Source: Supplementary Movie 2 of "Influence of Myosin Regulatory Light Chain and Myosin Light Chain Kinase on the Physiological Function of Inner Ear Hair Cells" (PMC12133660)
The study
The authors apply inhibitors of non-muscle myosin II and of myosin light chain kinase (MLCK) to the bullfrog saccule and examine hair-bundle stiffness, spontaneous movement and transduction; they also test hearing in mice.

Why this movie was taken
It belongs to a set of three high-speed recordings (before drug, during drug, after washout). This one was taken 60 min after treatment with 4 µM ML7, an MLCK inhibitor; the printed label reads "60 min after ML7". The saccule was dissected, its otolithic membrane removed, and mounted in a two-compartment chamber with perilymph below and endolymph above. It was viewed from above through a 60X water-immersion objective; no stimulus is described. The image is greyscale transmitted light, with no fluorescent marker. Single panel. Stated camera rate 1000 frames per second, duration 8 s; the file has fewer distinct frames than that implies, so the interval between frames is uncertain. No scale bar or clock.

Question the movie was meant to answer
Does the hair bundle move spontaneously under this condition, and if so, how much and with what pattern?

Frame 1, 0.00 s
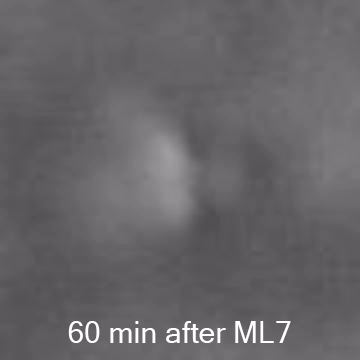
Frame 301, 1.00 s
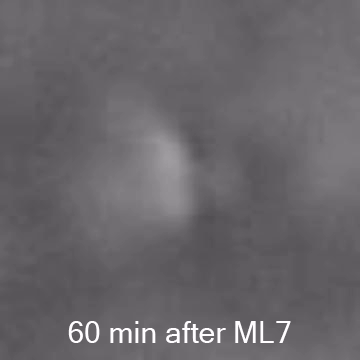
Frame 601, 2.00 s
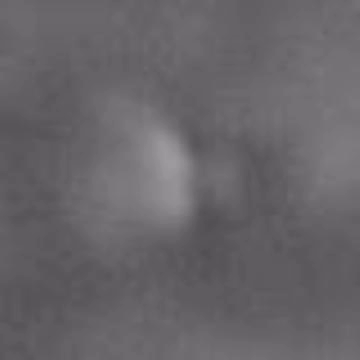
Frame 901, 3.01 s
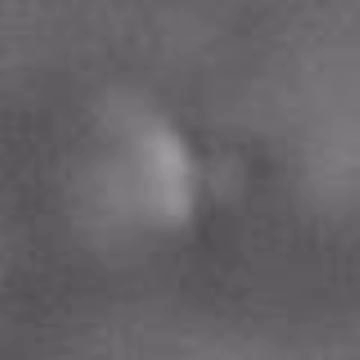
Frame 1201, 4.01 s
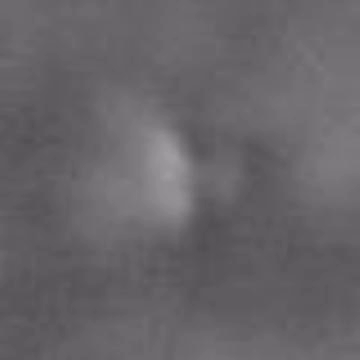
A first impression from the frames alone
The long rests look too evenly spaced to end purely by chance, although the bundle shows no drift during them. The rests last at least 2.11 s (cut off by the start), about 1.91 s, about 1.46 s and at least 1.57 s (cut off by the end). If three events fell at random in about 7 s of rest, all four gaps would be at least 1.46 s long in only about 0.5% of cases. That figure is post hoc and rests on three events, but it weakens my earlier reading that the rests end by chance. The resting line shows no ramp above the wobble, so if the timing is regular, the variable that sets it hardly shows in bundle position. Inference: a slow recovery process, such as stereociliary or somatic calcium, membrane potential or motor reloading, may make the bundle refractory for over a second. It would then act as a slow pacemaker or a noise-triggered excitable element.

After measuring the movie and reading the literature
Drug-slowed hair bundle twitches, perhaps semi-regularly
A frog hair bundle slowed by a kinase inhibitor makes three brief twitches in eight seconds with similar pauses and no build-up seen in the second before them, but three twitches cannot prove a clock, and other drug-treated bundles plotted in the same paper pause for much shorter or much less even times.

What cannot be tested comes first. Whether this bundle has a clock or a refractory period needs minutes of recording or timed pulses; neither exists here. The movie gives one bundle, three events and two complete rests.

What is seen is sound. After 60 min in ML7 the bundle rests on its positive side and makes three negative excursions at 2.15, 4.39 and 6.13 s, each about 4.4 px and 0.2 s long, while the background does not step and no frames are spliced. The four gaps are more even than random placement would usually give (0.5%). That figure is post hoc and leans on the two cut-off ends; the complete rests alone give 20%.

The rests are flat. In the second before departure the slope is 0.05 px/s against a null spread of 0.06, and a ramp of about 5-7% of a step would have been seen. The last half second is poorly bounded. This flatness is not shown to be special to the drug: the untreated bundle's slope is mainly relaxation after each return and is -0.6 +/- 1.0 px/s in the later half of its rests.

Evenness does not need a slow pacemaker. The same bundle without drug is already regular, its positive dwell having a CV of 0.14 before and 0.22 after washout. A noisy oscillator with interval CV 0.20-0.33 produces gaps as even as these in 6-20% of three-event windows, though only 2% at CV 0.50.

Fig. 3B, C of the paper gives four more ML7 traces, read by eye. With the movie, 3 of 5 traces are more even than random and 2 of 5 are not; the single other trace at the same dose and time is one of the uneven ones, with gaps of about 2.8, 4.0, 0.9 and 0.87 s. Rests under one second appear in 4 of 4 of these traces, or 3 of 4 if partial dips are ignored. A general refractory period over a second is therefore contradicted; one specific to this bundle is not. Against my own reading, this bundle is among the slowest and yet the most even.

I favour an ordinary noisy oscillator whose positive-side dwell is lengthened, at about 60%; the cause is inferred, not measured. The source paper plots the behaviour in Fig. 3, and its legend says Fig. S4B plots this movie; that image could not be opened. The text gives no rest timing where I read. The nearest paper opened, PMC3591416, already describes slow, calcium-sensitive recovery of quiet frog bundles. What is left as new is a small timing description in one bundle.

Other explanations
(1) A slow pacemaker or refractory period over 1 s, as proposed, about 15%, and only if specific to this bundle. For: the movie (1 bundle, 3 events); likelihood rises with refractory length, but such a fit always favours the longest value. Against: rests under 1 s occur in 4 of 4 ML7 traces of Fig. 3B, C if partial dips count, 3 of 4 with full dips only: about 0.9 s (4 uM 60 min), 0.09-0.87 s (2 uM 60 min), most rests at 4 uM 30 min, and 0.4 s (2 uM 30 min).
(2) Memoryless escape by chance, about 15%. For: no ramp; 2 of 5 ML7 traces fit random placement. Against: 3 of 5 do not.
(3) Noise-triggered excitability with a short recovery (0.1-0.3 s): cannot be separated from the best explanation; included in it.
(4) Splice, repeated frames or stage disturbance, under 3%. About 7% other.

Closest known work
Nearest: PMC12133660 (source, opened): plots the dips and rests; does not analyse their timing.
PMC3591416 (opened): bullfrog saccular bundles fall quiet after strong deflection, then resume; the quiet time depends on stimulus duration and calcium, and a slow feedback on a control parameter is proposed. Same: a slow hidden variable sets when a quiet bundle resumes. Differs: evoked quiet, position offset, no ML7.
PMC4634766 (opened): measures regularity of single bundles, called noisy. No drug.
PMC5156917 (opened): treats bundles as noisy nonlinear oscillators; cites Shlomovitz 2014 on phase-locked spiking (not opened, lead only).
PMC5820366, PMC6895040 (abstracts only): chaotic bundle dynamics.
Left as new: a rest-time description under ML7 and the bound on a position ramp in one bundle. No new mechanism.

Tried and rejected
Splice, loop or duplicate frames. Whole-field motion: not the cause of the steps, though jitter shared with background (r = 0.47) was subtracted before the final ramp test. Slopes in the last 0.3-0.5 s come mainly from one event and are not significant. Withdrawn from my first draft: a contrast between flat ML7 rests and ramping control rests, since the control's late-half slope is not different from zero; and the claim that evenness falls as oscillation slows, since the movie contradicts it. Late-half slopes in movies 3, 4 and 6 scatter in both signs and catch the transition edges, so they are not a usable control. Serial interval correlations in controls are weak or negative, -0.02 to -0.50. Limits: every fourth frame decoded; seconds rest on the stated 8 s; Fig. 3 values read by eye from a low-resolution figure, and all P values are nominal.

